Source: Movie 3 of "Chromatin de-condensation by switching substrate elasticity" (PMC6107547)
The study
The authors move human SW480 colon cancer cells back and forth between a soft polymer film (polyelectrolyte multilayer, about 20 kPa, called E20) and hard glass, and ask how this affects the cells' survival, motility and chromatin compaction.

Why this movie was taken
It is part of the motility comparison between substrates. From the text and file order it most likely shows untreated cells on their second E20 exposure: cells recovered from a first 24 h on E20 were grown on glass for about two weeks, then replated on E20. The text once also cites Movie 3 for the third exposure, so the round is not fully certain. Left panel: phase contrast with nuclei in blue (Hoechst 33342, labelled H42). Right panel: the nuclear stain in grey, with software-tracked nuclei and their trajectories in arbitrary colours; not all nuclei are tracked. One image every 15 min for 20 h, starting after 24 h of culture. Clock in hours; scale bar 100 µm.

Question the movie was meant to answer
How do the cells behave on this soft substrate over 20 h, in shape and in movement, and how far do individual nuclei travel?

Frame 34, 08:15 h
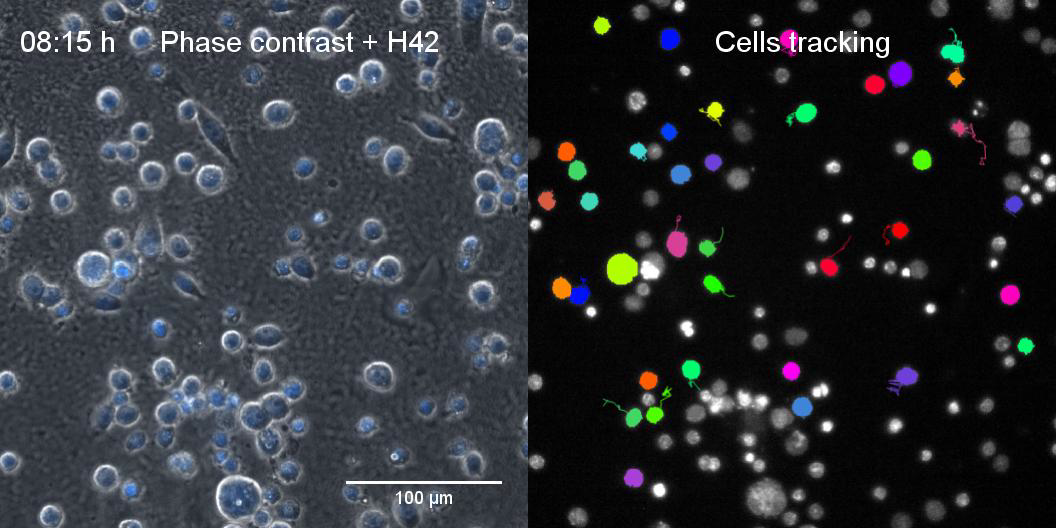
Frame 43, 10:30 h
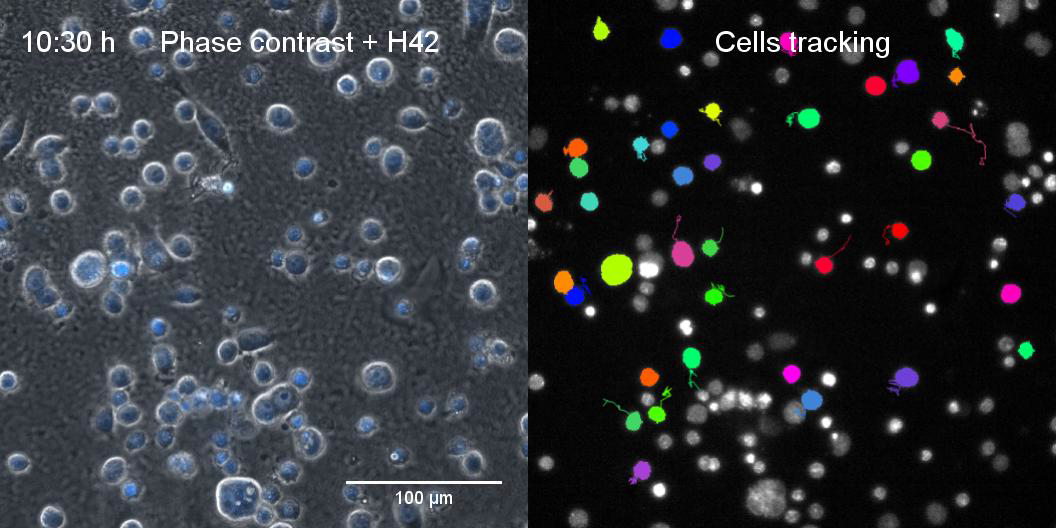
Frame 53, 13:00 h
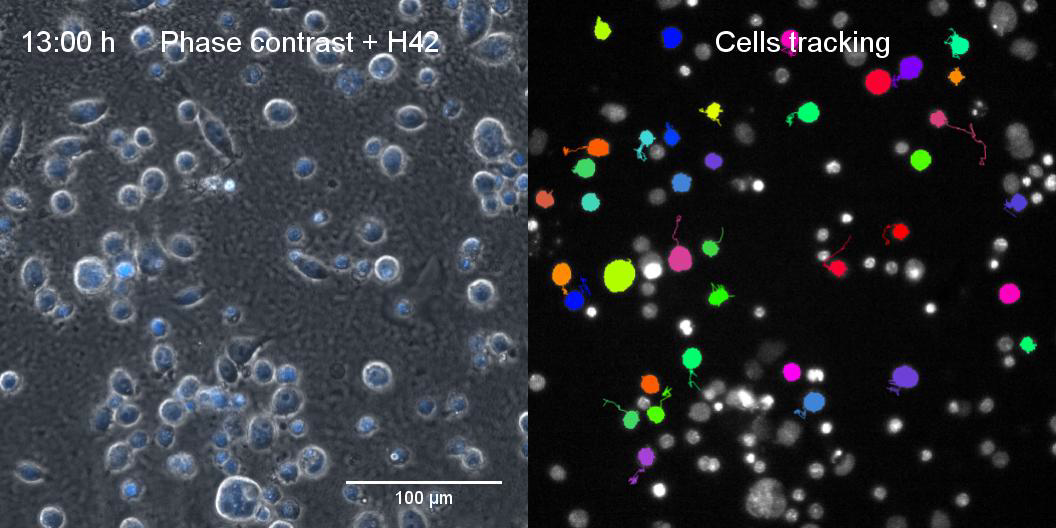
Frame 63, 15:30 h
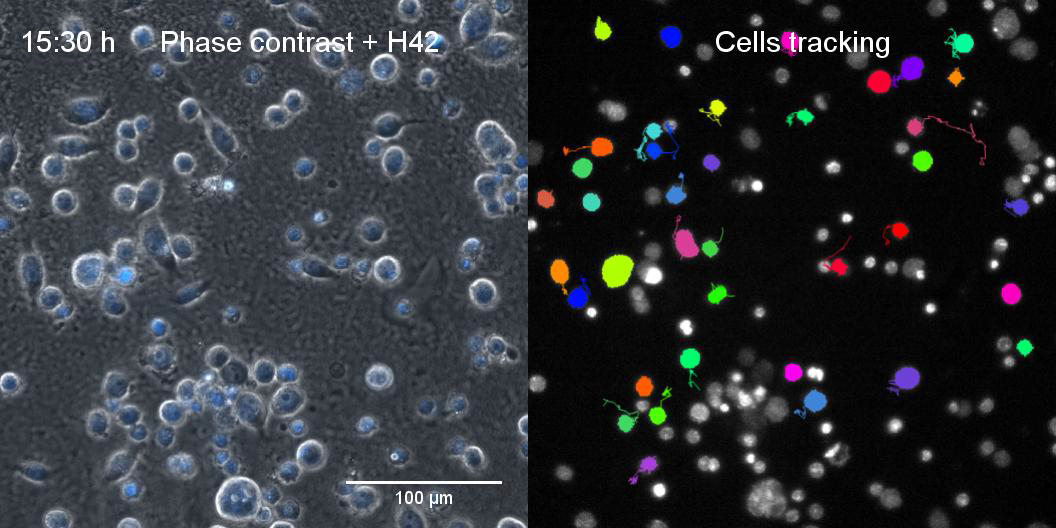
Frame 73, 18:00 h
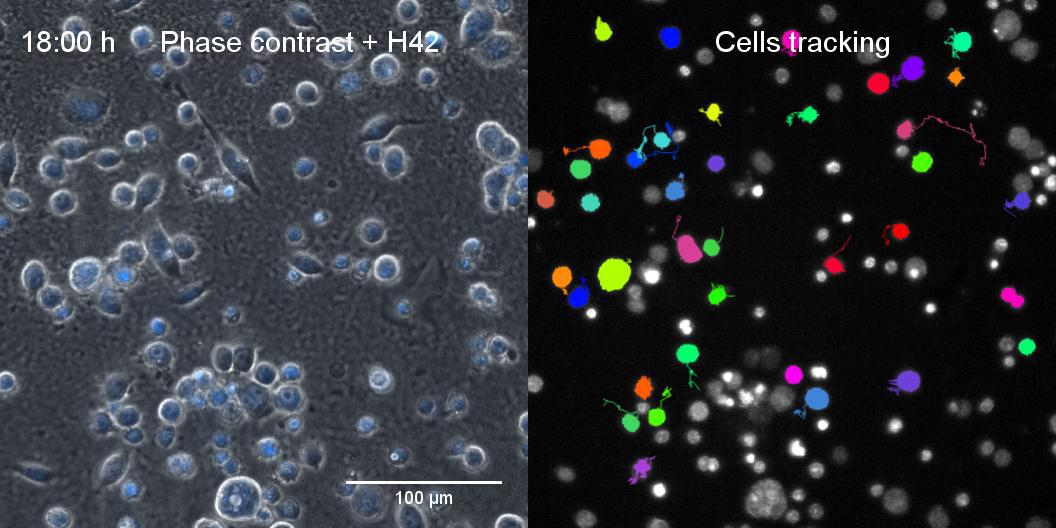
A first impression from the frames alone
Every observed pair of daughters comes back together after separating. The upper-left pair shares one outline by 11:00, the right-hand pair presses together by 17:15, and the upper-centre sisters drift to about 20 µm apart with a faint thread between them before rejoining at 19:45–20:00. On stiff surfaces, daughters normally respread and their traction helps sever the bridge. Without traction, elastic or contractile bridges may pull sisters back. Three of three is striking but small. Only the first pair is a moderate candidate for true cytokinesis failure.

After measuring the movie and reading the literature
Dividing cells re-merge, on glass as well
On the soft film two of three filmed divisions ended with the daughter cells flowing back together, but so did about ten of eleven followed divisions in the paper's one glass movie, so softness is not needed; stress from the DNA dye and its excitation light is a likely but untested cause.

When an animal cell divides, a furrow pinches it in two and a thin bridge is cut last. If the cut fails, the halves flow back into one cell with two nuclei. The first reader saw three divisions on a soft film and proposed that, without traction, uncut bridges pull sisters back.

Two of the three rejoin. The upper-left cell furrows at 09:00 with its chromatin off-centre, makes two round daughters about 15 µm apart, becomes one outline by 10:45 and remains one spreading cell with two overlapping nuclei for nine hours. Its daughter nuclei differ about 2.2-fold in DNA signal. The upper-centre sisters part to 21-23 µm with a faint thread, then close to 10-11 µm in the last half hour; the bright cleft disappears only in the final frame. The right-hand pair blebs and alternates between overlapping and two-lobed, and keeps some boundary to the end.

The decisive test was the reader's own: do sisters on glass rejoin too? In the one glass movie, about ten of eleven followed divisions ended as a single outline with two apposed nuclei or a lobed nucleus. One pair merged only about three hours after rounding apart, much as on the film. One division succeeded, leaving two cells 16-18 µm apart with a bright boundary. So softness is not needed. The count is by eye. The boundary measurement supports it unevenly: one merged pair still had nearly the boundary signal of the successful pair at +12 frames, two others kept weak signals, and three readings were spoiled by neighbours.

The cause is untested. Both movies share the imaging: Hoechst 33342 at 2 µg/mL and fluorescence every 15 minutes for 20 hours. A related dye with light tangles chromosomes and obstructs cytokinesis, and Hoechst slows growth at far lower doses. The same laboratory, with a brief 0.1 µg/mL stain, reported completed cytokinesis in these cells, but filmed only 2.5 hours. A high failure rate of this stock is the main rival. No unstained control exists in these movies.

The source paper does not report division outcomes in the text searched, Fig. 3 or supplement text. Late rejoining after a long-lived bridge is published for fibroblasts on soft gels. What remains is a caution: nuclei tracked in the glass and second-E20 movies include cells whose divisions fail. Phase contrast with and without Hoechst on glass, counting binucleate cells, would settle the cause.

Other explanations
1. Loss of traction on the soft film prevents bridge severing (first reader's view). For: about 23% of dermal fibroblasts fail on 1.6 kPa gels after long-lived midbodies (PMC4571092). Against: about 10 of 11 on glass do the same, with well-spread cells; E20 is about 20 kPa. About 8% as the main cause; a minor contribution cannot be excluded with 3 pairs.
2. High background cytokinesis failure of this SW480 stock. For: very large cells are present from frame 1; the same laboratory finds 4.8-13% segregation abnormalities. Against: a ~90% failure rate could hardly sustain a culture (inference), and at the start of the glass movie most cells look mononucleate with clear boundaries (impression, not counted). About 25%.
3. Abscission complete, sisters merely adhere and the boundary is invisible in phase. For: no membrane label; residual ridges in G3, G5 and pair 3. Against: glass neighbours and the one successful pair have bright boundaries, and pair 1 stays one spread cell with overlapping nuclei for 9 h. About 10% overall, higher for pair 3 and for the last frame of pair 2.
4. Focus, splice or projection artefact. Against: clock and frames continuous, neighbours unchanged. Under 3%, except for pair 3, whose lobes pass in and out of focus.

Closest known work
NEAREST, passages read: PMC4571092. Fibroblasts on soft gels form midbodies, stay connected for long, then presumptive daughters fuse and become binucleate; they succeed on hard gels. Same: late rejoining after a bridge. Differs: here it is also seen on glass, in SW480 cancer cells. What is left as new: only that these particular published movies contain it on both substrates, which is a caution, not a new biological effect.
PMC5823655 (passages read): without adhesion abscission halts; stiff matrix lets traction rupture the bridge; regression was rare. The glass result here does not fit it.
PMC3805547 (passages read): same laboratory, SW480 on glass/E50/E20; segregation errors rise with softness, cytokinesis reported complete. Differs: lower dye dose, 2.5 h of imaging.
PMC10509460 (passages read): SiR-Hoechst plus light gives bridges obstructing segregation and cytokinesis. Other dye.
PMC11468280 (passages read): Hoechst 33342 inhibits proliferation from 57 nM; no binucleation in the passages read.
PMC4891019 (search abstract only): cytokinesis regression with asbestos fibres.

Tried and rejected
Two-peak tracking of the H42 overlay worked for E20 pairs while nuclei were apart; zeros mean unresolved peaks, not fusion. It jumped to neighbours in glass G1 and late G3, so those values are not used. The midline-ridge fit took in neighbours for G1 and G8 and at +20 frames for G7; these are scored by eye only. Integrated H42 is valid only where two nuclei are resolved (frames 41-42). The glass count is by eye and not blinded; excluded are one pair that merged and then died (16:00-17:00) and one division at about 19:00, too close to the end. No statistical rate comparison: 2 of 3 versus about 10 of 11 cannot show a difference, nor prove equality.

